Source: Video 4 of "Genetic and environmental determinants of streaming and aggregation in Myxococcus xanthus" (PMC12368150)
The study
The authors film starving M. xanthus swarms on agar, define streams by cell movement, local alignment, local density and persistence, and test how streams relate to aggregates, which can mature into fruiting bodies.

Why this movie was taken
It is one of several examples of wild-type DK1622 spotted at high cell density (1.25 x 10^10 cells/mL, if the identification is right) on 1% agarose-TPM starvation medium. Grey signal is tdTomato, expressed by a minority of otherwise wild-type cells mixed 1:20 with unlabelled cells, so most cells present are not visible. Brighter areas hold more labelled cells. The suspension was not homogeneous and could contain preexisting cell clumps. Single panel, a 400 by 400 pixel crop, one frame per minute, printed clock 0 to 409 min; 0 min is about five minutes after spotting. The label "Pre-stream" is printed by the authors. Scale bar 50 µm.

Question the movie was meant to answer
How do the cells move and arrange themselves over time, and if streams or aggregates appear, where, when and for how long?

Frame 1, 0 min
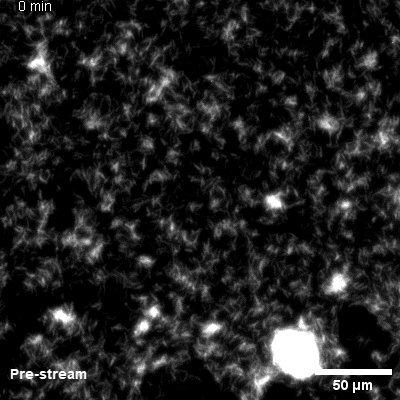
The swarm is a crowd of rod-shaped *M. xanthus* cells that has just lost its nutrients and not yet organised itself. In other work, these cells crawl by type IV pili pulling on neighbours and exopolysaccharide, and by gliding on adhesion complexes, and they periodically swap leading and lagging poles under Frz control. Starvation triggers the stringent response and cell-to-cell signals, including C-signal, that reduce reversals and favour aligned, persistent travel. Cells can then move collectively in streams and gather into mounds, some of which become spore-filled fruiting bodies. The movie asks whether, where and for how long that order appears here.

At about five minutes after spotting, the tdTomato cells form short, hair-like strands pointing in many directions, with alignment confined to small patches and no shared axis across the field. Several compact clusters, roughly 10 µm wide, and one saturated mass about 30 µm across already stand out. Development normally takes hours to build aggregates, so these are most likely clumps carried over from the suspension. The dark gaps, including one beside the large mass, lack labelled cells but may hold unlabelled ones. One frame cannot reveal movement, so the absence of streaming rests on the authors' "Pre-stream" label.

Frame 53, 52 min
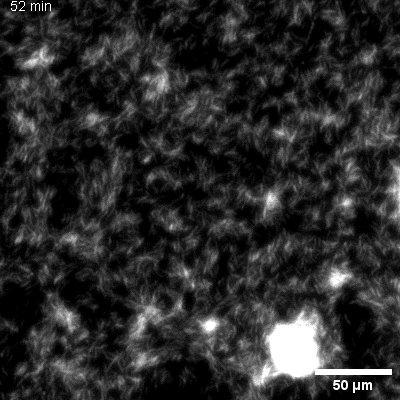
The cells have settled into a quiet phase in which they barely move, so the swarm is neither streaming nor building aggregates. During the first 25 minutes or so they still spread: the tight pair and the cluster to the left of the large mass fray into diffuse, strand-like patches, while a few compact clumps persist. This supports the idea that the clumps were carried over from the suspension, with cells crawling out once on agarose, although settling of the drop could also contribute.

After that the pattern nearly freezes. From about 26 to 52 min labelled cells shift on average by less than about 0.7 µm each minute, and the same bright strands stay in place. In other work, starving cells likewise show low motility for several hours before a burst of motion organises them into streams (PMC10654071); the cells may be adjusting to starvation, or to the surface, before their motility engines engage fully.

The large mass keeps its core but gains a fringe of labelled cells along its upper margin; whether cells are leaving or joining cannot be told. A second mass now shows at the right edge of the field.

Neighbouring cells lie side by side in somewhat broader patches, but the axes differ from patch to patch. The "Pre-stream" label ends at 29 min, yet no stream follows it here.

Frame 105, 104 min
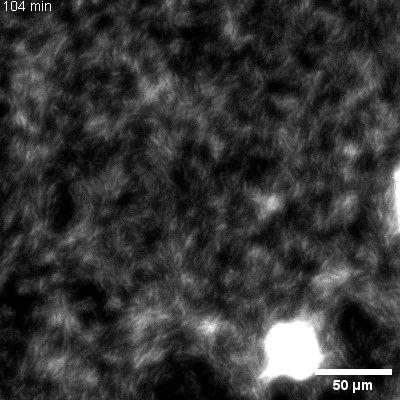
The cells are waking up: between about 70 and 104 min their average movement roughly doubles, to about 1.4 µm per minute, and the pattern that was frozen at 52 min begins to rearrange. This resembles the rise in motility that precedes streaming in other work, although its trigger cannot be read here.

As the cells move, small clumps lose cells to the mat. The compact clump left of the large mass stays tight until about 78 min, then spreads into a faint patch, and the one above the mass's right shoulder loosens into a slanted band. This fits motile cells crawling out of clumps carried over from the suspension, though the focus softens after about 66 min and exaggerates the blur.

The large mass stays in place; its smoother outline is probably defocus, and saturation hides any change inside. The right-edge mass, present since the first minutes, brightens faster than the rest of the field. Labelled cells are probably accumulating there, but the whole sheet also brightens, so more tdTomato per cell could contribute.

Cells between the masses form softly aligned patches, with some curving around the dark gap beside the large mass. No continuous stream feeds either mass yet.

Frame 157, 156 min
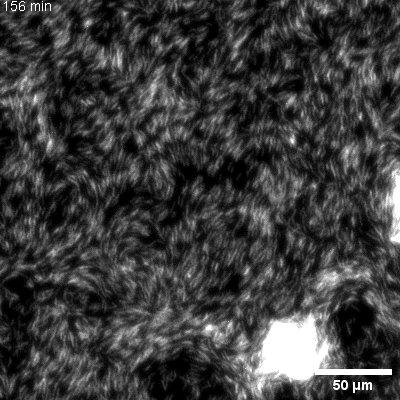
The swarm is now a densely packed sheet of fully moving cells. Average movement climbs further, from about 1.4 to 2 µm per minute, and along the steep axis about as many cells travel one way as the other, so the sheet rearranges without flowing. Traffic in both directions is what packed rods with two swappable poles would produce.

When focus returns between 121 and 130 min, individual labelled rods appear side by side in domains tens of micrometres wide, which bend into whorls and meet at differing angles. The sudden sharpening is optical, but patterns keep changing from 130 to 156 min while order grows between the two masses, so moving cells are probably aligning one another through contact. Between the large mass and the lower dark gap, cells form a slanted, aligned band, clearest around 147 min and looser by 156 min.

Labelled cells form a persistent arc over the gap beside the large mass, as if skirting an obstacle. An unlabelled clump could lie there, though this is a guess. The two small clumps nearby have largely loosened into the sheet. The large mass stays put, with a ragged upper edge again visible in focus.

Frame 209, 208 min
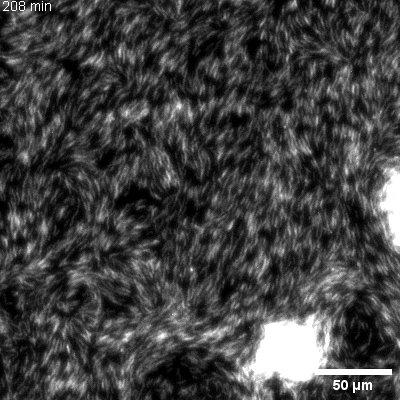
The swarm has reached its full streaming state: the authors mark "Peak Stream" from 170 to 199 min. Cells between the two masses increasingly share one steep, slanted axis across roughly 100 µm, clearest from about 180 to 208 min, while cells farther left still curl into whorls. The stream here is therefore a broad aligned sheet, and not a narrow file feeding a mass.

Within it, cells move on average about 2.2 µm per minute, and those travelling up and down the axis are nearly balanced, so net drift is small, at most about 0.3 µm per minute. The stream thus works as two-way traffic along a common axis. Contact alignment probably keeps cells on that axis; individual reversals cannot be followed among such packed cells. Neither speed nor alignment falls by 208 min, so the end of the authors' label does not mark a visible collapse.

Cells also form a band along the upper rim of the lower dark gap, pointing toward the large mass, and still bend over the gap beside it. The right-edge mass extends several micrometres farther into view with a ragged fringe, and the large mass broadens slightly. Cells may be joining them, but with such balanced traffic, delivery by the stream is unproven.

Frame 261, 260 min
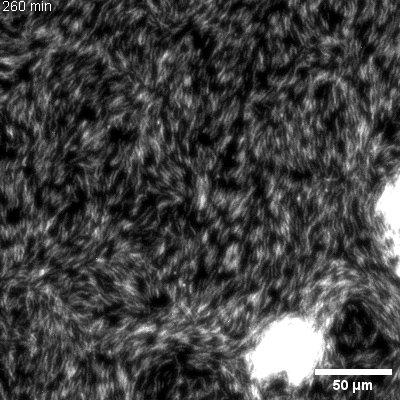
The swarm keeps streaming-like order and motion well past the authors' peak, so nothing yet announces aggregation. The "Peak Stream" label does not return, but cells between the two masses hold their steep shared axis through 260 min, with only local bends and small dark breaks, and still move about 2.2 to 2.5 µm per minute. Up and down traffic stays nearly balanced. Dense contact between moving rods is probably enough to maintain the pattern; the authors' peak presumably marks their combined stream criterion, which also requires persistence and density, and not the onset or loss of alignment.

Labelled cells gather into brighter patches that dissolve or move on between frames, such as one beside the right-edge mass at 217 min, so none has become a new aggregate. The large mass stays anchored and its upper outline rounds, while the right-edge mass gains a broken fringe along its lower flank. Cells are probably exchanging or rearranging there; net growth is unproven. Cells still curve around both dark gaps, consistent with lasting obstacles or unlabelled clumps.

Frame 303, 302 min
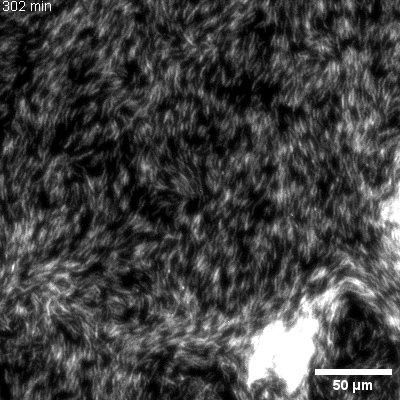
The two large masses have begun to give cells back to the swarm, so they now look less like stable aggregates. The mass beside the gap stays compact until about 274 min. Its upper shoulder then draws out along the gap, and by 302 min a bright, curved band of aligned tdTomato cells reaches over the gap's crest, while the mass's upper outline becomes notched. The brightness spreads outward from the shoulder, so cells are probably leaving along the rim, guided by contact with aligned neighbours, though some could be arriving the other way.

The right-edge mass broadens slightly until about 281 min, then quickly loosens into a diffuse fringe around a smaller core. Dispersal is likely, but it could also be shifting out of view. Surrounding rods stay resolved, so defocus alone is an unlikely cause.

The sheet itself starts to become uneven. From about 290 min labelled cells thin slightly in the middle and upper centre, while the lower-left crowd slowly brightens, an early hint of redistribution. Cells between the masses keep their steep shared axis and their speed, while cells at lower left still whorl.

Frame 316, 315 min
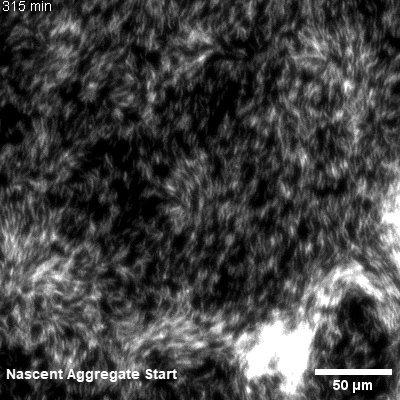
The swarm is breaking into crowded and sparse regions, and a new gathering of cells forms inside the former stream. At 315 min the authors mark "Nascent Aggregate Start", 116 min after the "Peak Stream" label ended, and their caption places this aggregate within a single stream. The best match is a rounded cluster about 30 µm across in the middle of the field: its tdTomato signal rises by roughly half from about 302 min while cells to its left thin out by more than half, with rods bending into it. The label points to no spot, so this match is an inference; in the authors' other examples, too, the aggregate forms in the middle of the field.

Cells at this site already move less than their neighbours, about 1.4 against roughly 2.5 µm per minute. Slowing where neighbours are crowded, known from other work as a traffic-jam effect (PMC10654071), could hold cells there. Labelled cells also become denser at lower left and in a band reaching the left flank of the large mass.

Over the gap, the brightest aligned cells shift from the mass's shoulder to the crest and down its far side, by roughly 2 µm per minute, while the band nearest the mass dims. This favours cells travelling outward along the rim.

The right-edge mass brightens and lengthens again by 311 min before becoming patchy, so its earlier loosening was not steady dispersal, as I had suggested.

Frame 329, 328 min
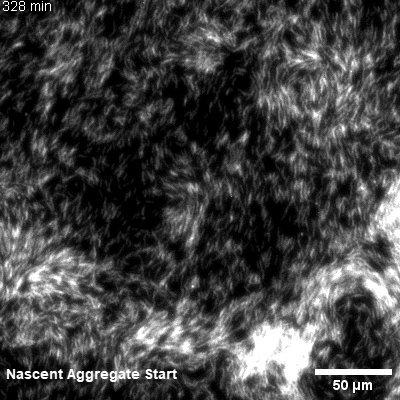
The nascent aggregate is at its height: the central cluster is now roughly twice as bright as its site was at 302 min and stays so from about 318 to 328 min, while the sheet around it empties. Cells in it move about 1.5 µm per minute, against about 3 µm in the thinned surroundings, although dim areas inflate that contrast somewhat. In other work, cells slow within aggregates and run longer toward them (PMC10654071); the slowing is seen here, whereas a bias in reversals is not measured. Piling into extra layers would also brighten the cluster, which keeps changing shape, with rods curving through it.

The same sorting acts more broadly. Labelled cells thin out through the centre and into the steeply aligned sheet between the masses, where small breaks widen into dark patches from about 322 min. Meanwhile they crowd into the lower-left sheaf, the band beside the large mass and a broad upper-right patch, where movement also slows. Cells remaining in the thinned sheet still point steeply, though slightly less uniformly, so the shared axis outlasts the loss of density.

Around the gap, the band of cells widens beyond the crest while its brightest streak lies on the far side, consistent with continued travel along the rim. Neither large mass clearly grows, so the crowding is not simply feeding the old clumps.

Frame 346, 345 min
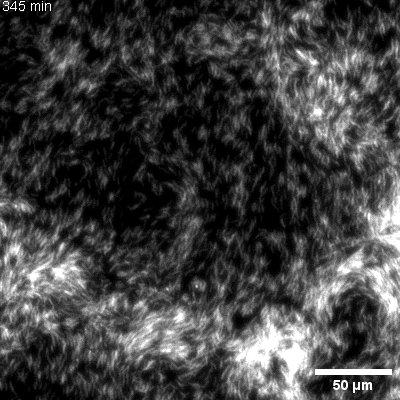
The nascent aggregate dissolves while broader crowded regions hold their cells. The central cluster fades from about 331 min, loses about a third of its signal by 342 min, and is only a faint, slanted wisp by 345 min. This fits the authors' caption, which says that the aggregate dissipated soon after forming. "Nascent Aggregate Start" stays on until 344 min, but each of the authors' labels lasts 30 minutes, so its end does not time the dissolution. In other work, small aggregates are the ones most often abandoned, mainly because nearby cells reverse sooner when heading toward them than when heading away (PMC10654071). That could apply here, though reversals are not measured.

The small upper-centre patch also pales. By contrast, the upper-right patch gains a sharper left border, with cells lined up along it from about 339 min, and the lower-left sheaf and the band beside the large mass persist. Cells in these large regions move about 1.3 µm per minute, roughly half the speed of cells in the sparse areas, so slowing probably helps retain them. Unlabelled cells could alter the true densities.

The old clumps do not simply win: the large mass becomes more broken, with dark breaks inside it, suggesting loosening. The right-edge mass sends strands down toward the band over the gap by 345 min, so cells may be exchanging there.

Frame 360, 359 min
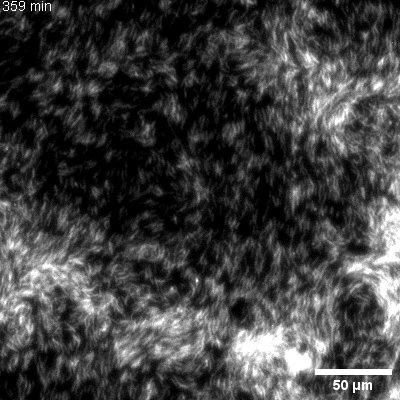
The cells of the dissolved central aggregate have merged back into the sparse sheet, whose middle does not refill: by about 353 min the site is no brighter than its surroundings. In the crowded regions cells keep regrouping along curved paths, without compacting into mounds.

Over the gap, tdTomato cells thin out on the flank facing the large mass, mainly after about 350 min, while the crest and far side stay bright and join the right-edge mass through aligned strands by 359 min. This fits continued travel along the rim toward that mass, though its growth cannot be judged at the field edge. Labelled cells also fill the gap's lower part, leaving a rounder dark core, so any obstacle there is probably smaller than I assumed.

The large mass loses its ragged upper shoulder by about 352 min and contracts into a flatter bright band with a separate lobe, so local regrouping fits better than the steady loosening I suggested at 345 min.

Cells in the upper-right patch draw into branching, differently angled bands, and those in the lower-left sheaf bend around a dimmer interior, probably as aligned groups turn together, although unlabelled cells could occupy the dim places. Movement inside both stays slow, and no steady circulation is evident.

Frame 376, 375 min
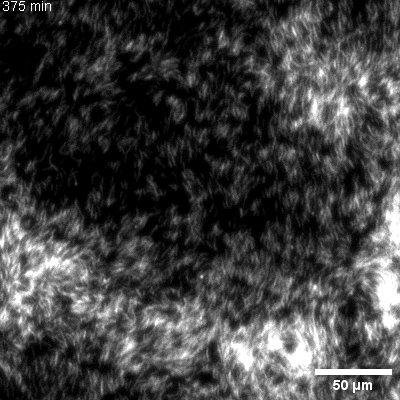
The cells keep regrouping within the crowded regions, and the arc around the gap is coming apart. Its tdTomato-rich crest dims after about 364 min and aligned cells spread into the upper gap, while the far-side cells gather into a compact bright mass at the field edge by 375 min. Cells probably continued along the rim and accumulated there, though further travel out of view is possible. The gap shrinks to a ragged dark strip, so a fixed obstacle now looks unlikely; a shifting pocket of unlabelled cells fits better.

The large mass broadens into bright lobes around a dark hole roughly 10 µm wide, which persists from about 367 min. Cells may be circulating around it, as they do in some aggregates, but unlabelled cells could fill it.

Labelled cells reoccupy the dim interiors of the upper-right patch and lower-left sheaf, so the bends I noted at 359 min were transient. The middle stays sparse, which supports retention in the crowded regions.

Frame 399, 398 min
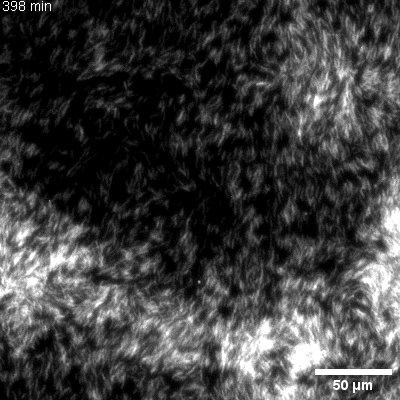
The cells are consolidating into a few broad crowded regions while the sparse middle fails to refill, so the uneven density has now lasted over an hour. The lower-left sheaf stays dense and joins the large mass through a continuous belt of tdTomato cells. Movement along the belt is nearly balanced in both directions, so it does not visibly carry cells toward either end. No compact mound or new author label appears.

In the large mass, labelled cells fill most of the dark hole by about 381 min, one bright lobe persists beside it through 398, and other dim pockets open and close nearby. The hole was short-lived, so my suggestion of circulation around it has little support; local repacking fits better.

At the field edge, the compact mass loosens mainly after 394 min, as its cells spread into nested arcs bending over and into the former gap. The arc I described as coming apart has therefore re-formed, probably because contact with curved neighbours keeps guiding cells.

The upper-right patch slowly fades, by about a tenth since 375 min, and draws into steeper strands by 398 min, while the lower-left sheaf keeps brightening. Retention is probably weaker in the upper patch.

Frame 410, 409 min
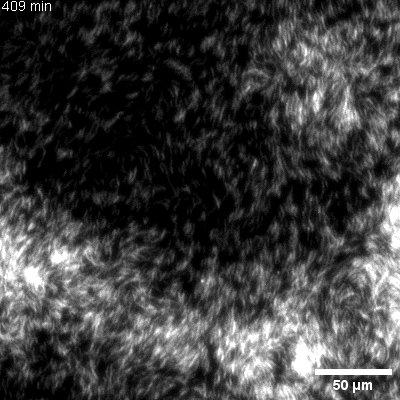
The cells end the movie in a few crowded regions that persist while being reshuffled internally, as expected of early, still fluid aggregation. In the lower-left sheaf, tdTomato cells gather into two small bright foci over about the last ten minutes. These may be local pile-ups, but the central cluster grew and then dissolved within about 45 min, so their persistence cannot be judged yet.

Over the former gap, the nested arcs close into a whorl of cells roughly 40 µm across as their bright crest spreads and dims. Steric alignment probably bends the rods around one another; cells move within it, but no consistent rotation emerges. A thin, curved dark seam separates this whorl from cells fanning up from the large mass, probably where two differently oriented groups meet. The mass keeps its bright lobe, and the belt to the sheaf persists.

The upper-right patch survives but is still slowly fading. The middle remains sparse, and after nearly seven hours no mature fruiting body is evident here.

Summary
Starving *M. xanthus* rods move, align by contact and, in other work, change their reversals and speed through signalling and crowding. Such behaviour can turn a disordered swarm into streams and aggregates. At 0 min, tdTomato cells formed randomly oriented patches with scattered clumps, probably carried over from the suspension. After brief spreading, cells barely moved from about 26 to 60 min, then sped up until about 150 min to roughly 2 µm per minute as small clumps dispersed and aligned domains formed. During the authors' "Peak Stream" (170–199 min), cells between the two large masses shared a steep axis and travelled along it in both directions almost equally. That order and speed outlasted the label.

From about 290–308 min, labelled cells thinned in the middle and crowded into lower-left and upper-right regions. At 315 min ("Nascent Aggregate Start", shown until 344 min) a cluster about 30 µm across was forming inside the former stream; it peaked at about 318–328 min and had dissolved by about 350 min. The large masses loosened and regrouped unevenly. By 409 min, a dense lower-left sheaf joined the mass beside the former gap through a belt, and a whorl occupied that gap. Crowded cells moved more slowly, but no mature fruiting body was evident.

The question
The movie answers this largely. Cells went from disorder and near-rest (0–60 min) to motile, locally aligned domains (by 156 min) and a broad aligned sheet with two-way traffic, strongest in order from about 180 min and still present at 300 min, so the authors' 170–199 min window marks a peak and not the stream's limits. One nascent aggregate arose within that sheet and lasted roughly 45 min (about 305–350 min), matching the authors' caption of an aggregate that began within a single stream and dissipated soon after. The printed label names no site, so the match is an inference, though a strong one. Broad crowding at lower left lasted to the end. Whether streaming delivered the cells is unresolved, since net flow was small, reversals were not measured and unlabelled cells are invisible.

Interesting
1. The large early masses lost their compact outlines after 274 min instead of simply growing. Starving cells may leave inherited clumps, which would then be poor aggregation seeds. I am fairly sure of the loosening, less of net loss. Test: track cells at lower exposure, with a wider field and height imaging.

2. Cells in the short-lived central aggregate and the lasting crowded regions moved about 1.3–1.6 µm per minute, against roughly 2.5–3 µm in sparse areas, yet only the central one dissolved. Slowing alone may not decide an aggregate's fate; in other work, small aggregates disperse when cells reverse sooner on approaching them (PMC10654071). Confidence is good for slower crowded cells, though dim areas inflate the contrast, and low for the cause. Test: label far fewer cells, track single reversals around stable and dissolving aggregates, and compare Frz and C-signal mutants.

3. Cells curved around a labelled-cell-poor gap for hours, then filled it with a whorl about 40 µm across by 409 min. The gap may have been an unlabelled pocket whose boundary guided incoming cells. The replacement is visible; its cause is a guess, and no consistent rotation was found. Test: label the remaining cells in a second colour and follow single cells around the whorl.

